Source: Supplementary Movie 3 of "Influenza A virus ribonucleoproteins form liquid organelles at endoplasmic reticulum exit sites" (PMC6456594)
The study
Influenza A has eight RNA segments, each packaged with nucleoprotein (NP) and the viral polymerase as a ribonucleoprotein (vRNP). In infected cells vRNPs gather in cytosolic spots that the authors call viral inclusions. They use live imaging, drugs and electron microscopy to ask what these inclusions are and how they form.

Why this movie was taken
It is part of the basic live description of inclusions, with no drug added. A549 cells (human lung epithelial line) were transfected with a GFP-NP plasmid and co-infected with influenza A/Puerto Rico/8/34 (PR8) at an MOI of 5. GFP-NP is incorporated into vRNPs, so the signal, shown in white on black, reports tagged NP, including that in vRNPs. Single panel, part of one cell at 16 h post-infection, one frame about every 4.8 s for about 101 s. The printed clock runs from 5 min 03 s to 6 min 44 s. Scale bar 5 µm. Any yellow squares are the authors' annotations.

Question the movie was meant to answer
How do individual GFP-NP inclusions behave over time in position, shape and relation to their neighbours?

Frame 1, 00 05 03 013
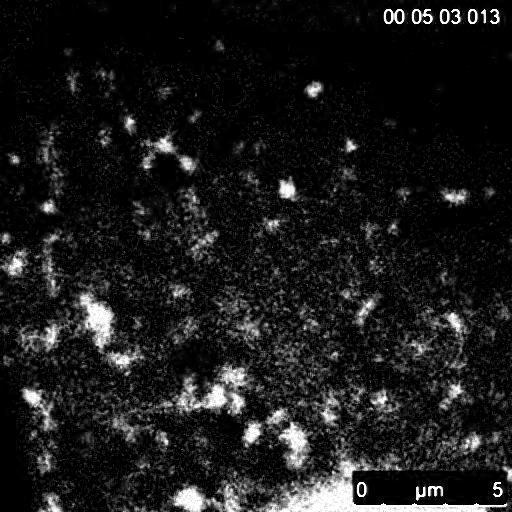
Influenza A copies and transcribes its genome in the nucleus, then exports the eight segments as vRNPs, each an RNA coated with NP and carrying a polymerase. In the cytosol, earlier work links vRNPs to the host GTPase Rab11, on recycling membranes that microtubule motors can move. All eight kinds must eventually reach the plasma membrane and be packaged together, and inclusions are suspected sites where different segments meet. With no drug added, this recording asks whether inclusions are fixed aggregates or bodies that move, deform, fuse and divide.

At 16 h post-infection, this cell is well into the late phase. GFP-NP has gathered into many separate cytosolic inclusions over a dimmer haze, probably dispersed vRNPs, free tagged NP and out-of-focus material. Inclusions range from compact spots about 0.5 µm across in the outer cytoplasm to an irregular body roughly 2 µm long, with a smaller neighbour close to its lower end. Others form clusters, one with a faint thread trailing from it, and some border dark gaps that may be organelles excluding NP. The very bright mass at the bottom edge is probably the nucleus or crowded perinuclear cytoplasm. One still cannot show whether touching inclusions are joining, separating or merely adjacent.

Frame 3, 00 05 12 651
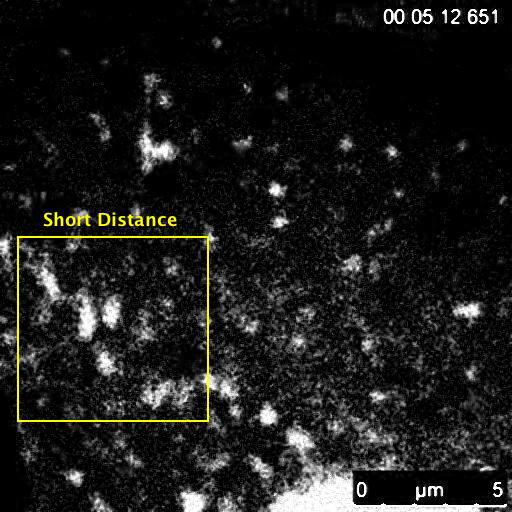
The large inclusion appears to divide, which suggests that its vRNPs are held together loosely enough to be pulled apart within seconds. Its roughly 2 µm body first shortens and pushes out a lateral arm, and about 5 s later two elongated bodies lie side by side with a narrow dark gap between them. Together they carry about as much tagged NP as the body did just before, as a split would leave. The smaller neighbour turns and shifts by about 0.7 µm but stays separate, so closeness alone has not made them fuse.

Other inclusions also reshape: the cluster beside the dark gap nearer the nucleus gathers into a brighter mass about 3 µm long, then spreads into dimmer pieces. The authors' "Short Distance" box opens on the three close bodies; their legend uses it for short-distance fusion, so these are meant as the partners.

Motors tugging on Rab11 membranes within a deformable inclusion could probably do this, as could a liquid-like body stretched until it splits, or vesicle clusters loosening. In other work inclusions also fuse, divide and slide along the endoplasmic reticulum [PMC10695400]. With a single plane every 4.8 s, a second inclusion entering focus remains possible, and division alone does not prove a liquid.

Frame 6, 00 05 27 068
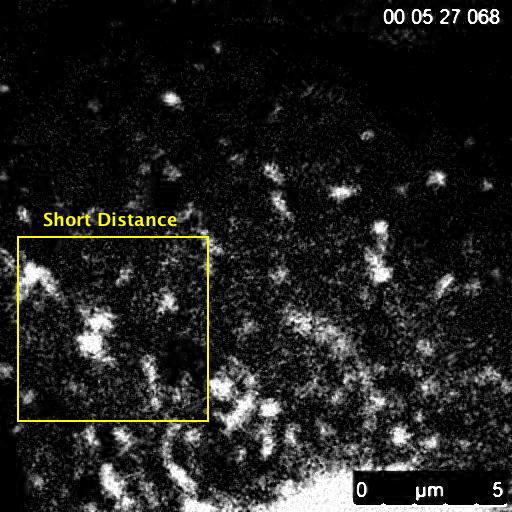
The separated bodies come back together, so the vRNPs in these inclusions appear able to part and regroup within seconds. About 5 s after the split, the two elongated bodies and the smaller neighbour form one curved, nearly continuous inclusion; it draws into a compact irregular mass, then becomes two broad lobes touching at a narrow waist. The earlier split now looks like a transient loosening, and the neighbour that had stayed apart has probably joined: the regrouped inclusion holds roughly nine-tenths of the three bodies' combined NP signal, too much for a partner simply to have left.

The merged inclusion does not settle into a smooth sphere, as a low-viscosity droplet left alone would. Motors pulling on Rab11 membranes probably keep deforming it, or it may be a cluster of tethered vesicles; overlap in depth could also mimic fusion.

Elsewhere, the inclusion nearest the cell's left side compacts and then bends into an arch, while the branched outer cluster breaks into smaller pieces. Curved strands about 2 to 3 µm long near the perinuclear mass suggest vRNPs strung along membranes or tracks, though neither is labelled.

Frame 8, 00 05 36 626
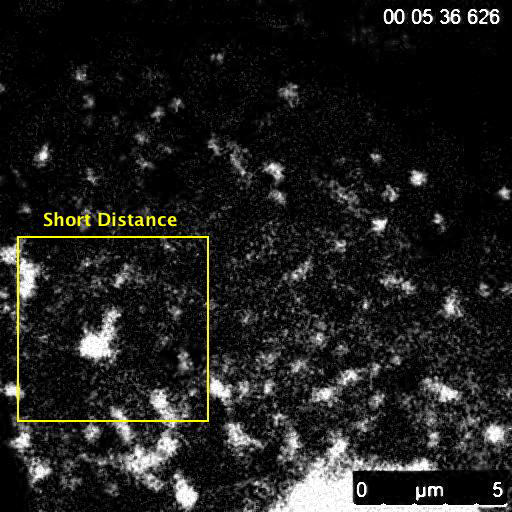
The regrouped inclusion now behaves as one body: its waist disappears within about 5 s as the two lobes become a single irregular mass, which supports real coalescence over chance overlap. By the next frame that mass has rounded at one end and extends an arm roughly 1 µm long. Its centre hardly moves, so the vRNPs are being rearranged in place rather than carried away. Cohesion probably draws the material together while motors pull Rab11 membranes outward, though the arm could also be a vesicle cluster docking or leaving.

The arched inclusion near the cell's left side follows a similar course, compacting and then elongating beside a second bright piece.

In the middle cytoplasm, the hazy band of tagged NP breaks up, and a beaded row about 3 µm long later appears closer to the perinuclear mass, perhaps inclusions lined up on a microtubule. Many small outer inclusions cannot be matched between frames, so they either travel faster than this sampling can follow or leave the focal plane.

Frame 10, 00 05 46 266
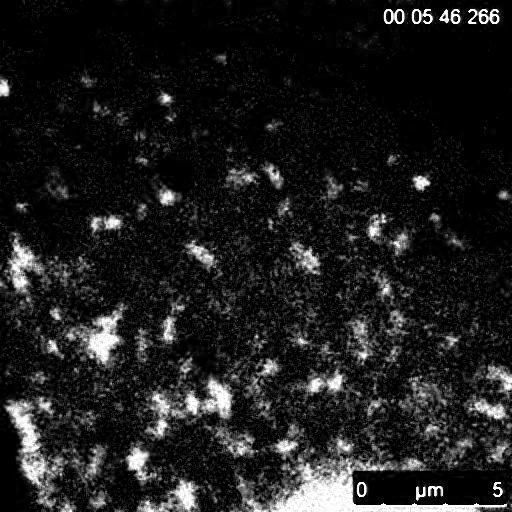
The large inclusion stays in place while it first swells and then shrinks back, so it exchanges material as well as reworking its outline. Within about 5 s its arm is gone, a tapering tail points toward the perinuclear mass, and its area and NP signal are up by roughly half. In the next frame that gain and the tail have disappeared, a thin arm projects away from the nucleus, and two small spots lie to one side. Its centre shifts only a few tenths of a micrometre, so its vRNPs seem loosely held and pulled in changing directions, probably by motors on Rab11 membranes. Vesicles docking and leaving would look similar and explain the brief gain more directly; a body rising through the focal plane is another possibility.

The beaded row contracts to a rod about 1 µm long, then appears as two adjacent spots, so any alignment on a track was brief. Farther out, a tapering streak about 2 µm long gives way to a shorter rod nearer the cell interior, possibly one inclusion carried along a track. Scattered spots beside the dark left border form a strip about 3 µm long.

Meanwhile one compact outer inclusion barely moves, so neither motion nor reshaping is uniform.

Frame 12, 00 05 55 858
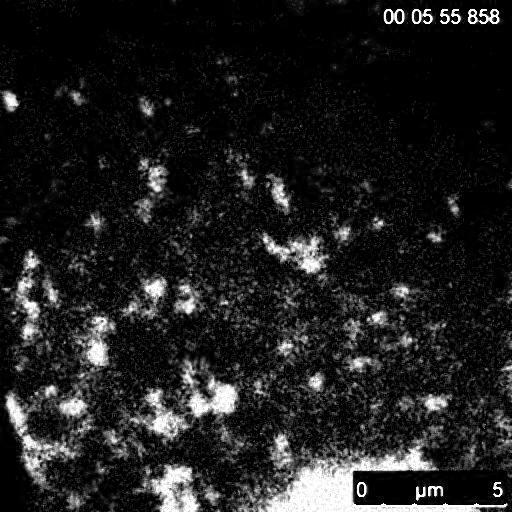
The large inclusion now stretches and gives up material, so its vRNPs seem cohesive enough to draw into a bridge yet weak enough to part. Within about 5 s, its body is joined by a dim strand to a bright rod nearly 2 µm away, and body and rod together hold about the signal the body had before. By the next frame only dim patches remain of the strand: the body, barely moved, keeps a small lobe and about 70% of its earlier signal, while a separate, compact satellite inclusion lies about 1 µm beyond the rod's former position. A motor pulling a Rab11 membrane could probably thin and break such a link. However, one of the small spots present just before lay less than 1 µm from the rod's place, so a neighbour may instead have docked briefly and left.

In the middle cytoplasm, another inclusion opens into a ring-like shape with a dim centre, then gains a tail over 1 µm long while staying in place, which suggests vRNPs clustered around membrane rather than a uniform drop. Nearer the perinuclear mass, two inclusions end up broadly touching, and fusion remains unproven. The inclusion near the cell's left side, arched earlier, draws out to about 2 µm and divides into a column of beads, as expected if its parts are only loosely tethered. The strip beside the dark border thins, then brightens again with a branch round a dark gap.

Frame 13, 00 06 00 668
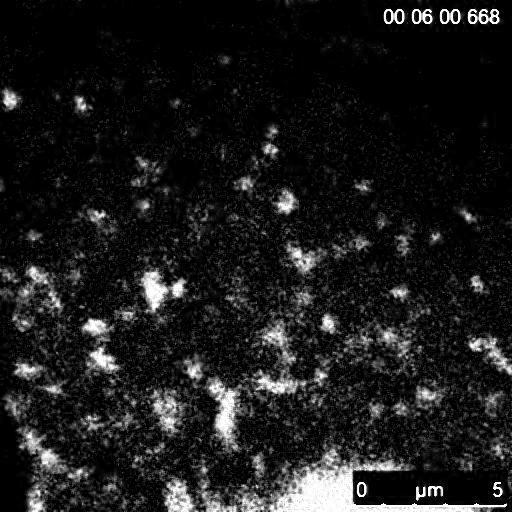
In these 4.8 s the large inclusion divides while its satellite grows, so material seems to pass between bodies on this time scale. The body and small lobe of the large inclusion now stand apart as two pieces with a dim gap, still at its old position near the left border. About 2 µm away, the satellite more than doubles in area to nearly 1 µm², with a small lobe almost touching it, while the curved neighbour that lay about 1 µm off is no longer separate. NP signal in that neighbourhood rises only slightly, so the satellite probably took in material already close by, although two vesicle clusters crowding together would look alike.

Near the perinuclear mass, the touching pair becomes one column a little over 2 µm long with about nine-tenths of the pair's signal. This fits fusion followed by stretching, probably by motors on Rab11 membranes, better than one partner leaving.

In the mid-outer cytoplasm, a rod about 1 µm long is replaced almost in place by a rounder inclusion of about 0.7 µm and nearly equal signal. Surface tension in a liquid-like body could do this, though a tilting rod would look similar. The neighbouring ring-like inclusion loses its tail and shrinks, and the beaded column by the left side loosens into a faint loop, its vRNPs dispersing or leaving focus.

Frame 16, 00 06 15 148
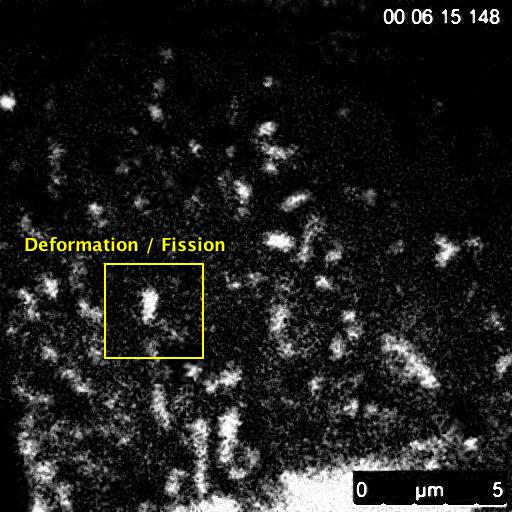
The two inclusions followed so far now part company: the large one disperses while its satellite keeps a core. The large inclusion's two pieces remain beside each other for about 5 s, then give way to a dim, curved cloud. Most of their NP signal is still nearby in that frame and is lost only as scattered pieces follow, so its vRNPs probably loosened apart, like a vesicle cluster coming undone, before spreading or leaving focus.

The satellite, which the authors' "Deformation / Fission" box now marks, rounds into a compact mass about 1 µm across. Its side lobe is gone, and a rod appears about 2 µm away beyond the box; their signals together come close to the earlier total, so this may be the lobe split off and carried away. The compact mass then joins a lateral arm over 1 µm long, where a dim patch had been, and in the next frame is a rod of similar length but only about half a micrometre wide, with faint material where the arm was. Motors on Rab11 membranes probably drew material out, but no departing fragment can be followed from the arm, so a passing neighbour, dispersal or loss of focus remains possible.

Near the perinuclear mass, the column ends as a hooked body with a separate piece above it. In contrast, a compact inclusion at the far left barely moves.

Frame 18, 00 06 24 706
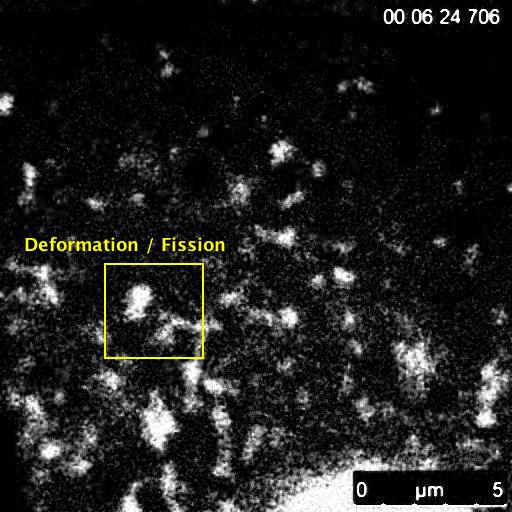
The boxed inclusion bends, then returns to a broad body beside a second piece, so it keeps its cohesion after each deformation. Its rod becomes hooked within about 5 s, with a dimmer lobe almost touching its inner side; by the next frame the main body is compact again, roughly 1 µm across, and a dark gap separates it from a branched, dimmer piece. That piece connects to a thin strand that turns toward the perinuclear mass, perhaps vRNPs drawn along Rab11 membrane or a track.

The gap fits the fission named in the authors' label, but the amounts do not fit simple division. The main body brightens by about three-quarters as the lobe also brightens, more than the modest rise across the whole field, so NP must have arrived along the strand or come up into focus. The earlier thinning likewise cannot be read simply as lasting loss of vRNPs.

Nearer the nucleus, two faint parallel strands are replaced by one bright body nearly 2 µm long. Coalescence is possible, but it holds about two and a half times their signal, so other material must have joined or entered focus. A bright mass beside them gives way to a dim, beaded column. A long rod elsewhere bends into an arch, then becomes a diffuse cluster. The compact far-left inclusion again barely moves.

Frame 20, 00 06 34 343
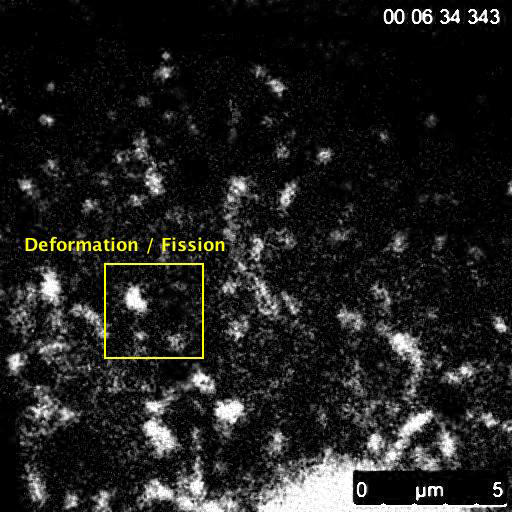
The boxed inclusion keeps a cohesive core while the material beside it is lost, so the separation looks more complete. Within about 5 s, its body narrows to a slanted rod and the branched piece and its strand give way to two faint spots; by the next frame the core is compact, under 1 µm long, and stands apart from them with its signal nearly unchanged. The vRNPs beside it may have been carried off on Rab11 membrane, dispersed or left focus.

Nearer the nucleus, the bright body opens into a hook, then becomes a rod. A small piece near its end is joined by a thin bridge to an inclusion over 1 µm away, perhaps a membrane tether. Across the cell, a diffuse inclusion condenses into an oblong of about the same signal, then draws out a tail, making it a little over 2 µm long, as expected if cohesion and motor pulling alternate.

The compact far-left inclusion, after about 40 s almost in place, slides against the edge of the recorded field within 5 s; in the next frame only a faint rim remains there. It probably moved out of view rather than dissolving, so even this quiet inclusion was not anchored for good.

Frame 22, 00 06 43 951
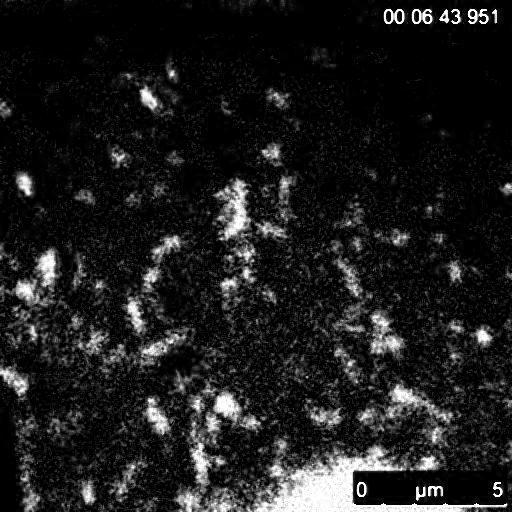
The core of the formerly boxed inclusion persists while vRNPs gather beside it, so separation has not left it isolated. Within about 5 s the compact core lengthens to a rod a little over 1 µm long, still almost in place. By the next frame it is thinner, with about 40% less signal, and lies at the inner end of a beaded arc curving round a dark gap, probably an organelle or membrane that excludes NP. The two faint spots are replaced by an oblong about 1.5 µm long and several times brighter, so another inclusion has probably arrived rather than the spots simply fusing.

In the middle cytoplasm, scattered pieces give way to a bright column about 2 µm long. Near the nucleus, the rod and its bridge become a dim branched patch, then a rod reappears, though its identity is uncertain.

Over this recording, inclusions repeatedly deform, appear to join and part, and partly recover, unlike fixed aggregates. Their fates differ: the first large inclusion regrouped, shed material and dispersed, while its former satellite still has a core. Cohesion opposed by motor pulling on Rab11 membranes is a plausible explanation; liquid-like droplets and tethered vesicle clusters both remain possible.

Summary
In this infected A549 cell, vRNPs exported from the nucleus gather into many cytosolic inclusions. About 40 to 50 stayed visible per frame, but they were continually remodelled: the pattern resembled itself only weakly after 5 s and hardly at all after 24 s.

A roughly 2 µm inclusion split into two bodies by 05 12, regrouped with its neighbour by 05 27 and was one mass by 05 32. It swelled briefly at 05 41, and at 05 51 a dim strand linked it to a rod; by 05 56 a satellite inclusion lay about 2.5 µm away. The large inclusion then divided at 06 01 and dispersed into a dim cloud by 06 10.

The satellite is a different body, and is the one boxed from 06 05. It grew at 06 01, probably by taking in a neighbour, then lost a lobe, threw out an arm, narrowed and broadened, and kept a core to 06 44.

Cohesion among vRNPs or their membranes, opposed by motor pulling, probably explains this behaviour; neither membranes nor motors were labelled.

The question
The movie answers partly. It clearly shows that inclusions change shape within one 4.8 s interval and that their mobility is uneven: some stay within tenths of a micrometre for several frames, while many small outer ones cannot be followed.

Neighbours appear to join, part and rejoin. The best evidence for fusion is the regrouping at 05 17–05 32, within the "Short Distance" sequence that the authors' legend calls short-distance fusion; the joined body kept about nine-tenths of its partners' signal. For fission, the best cases are the first split at 05 12 and the lobe lost by the boxed inclusion at 06 05. The later gap at 06 24 is weaker, because both pieces brightened. Touching alone did not guarantee fusion. A single plane at this frame rate cannot exclude overlap, focus changes or mistaken identity, nor distinguish liquid droplets from tethered vesicles.

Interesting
1. Inclusions border or curve round NP-poor spaces, as in the ring at about 05 51 and the arc at 06 44. They may assemble along an organelle such as the endoplasmic reticulum, on which inclusions have been seen to fuse, divide and slide [PMC10695400]. I am moderately sure of the arrangement, but not of what fills the spaces. Co-imaging with organelle markers, or correlative electron microscopy, would test it.

2. Joined bodies seldom settle into lasting spheres, and compact shapes soon stretch again. Active forces may outpace relaxation, or the bodies may be vesicle clusters. In the authors' GFP-NP movie with nocodazole, inclusions look rounder and move less than in their untreated control, while their legend still marks fusion and fission under latrunculin A. This favours microtubule-based pulling over actin, though these are single cells at 10 h. Other A549 work found that vRNP movement largely survives nocodazole and that infection lowers dynein on Rab11 [PMC6946661], so I am fairly sure of the shapes but not of the motor. Photobleaching and fast volume imaging with motor inhibition would help.

3. Typical inclusion size hardly changes with distance from the perinuclear mass until about 9 µm out, beyond which inclusions are smaller. The thin cell edge may simply hold, or show, less of each body; supply from the nucleus would predict a steadier gradient. My confidence is low to moderate, from one plane of one cell. Volume measurements across many cells, and again after blocking nuclear export late in infection, would test this.

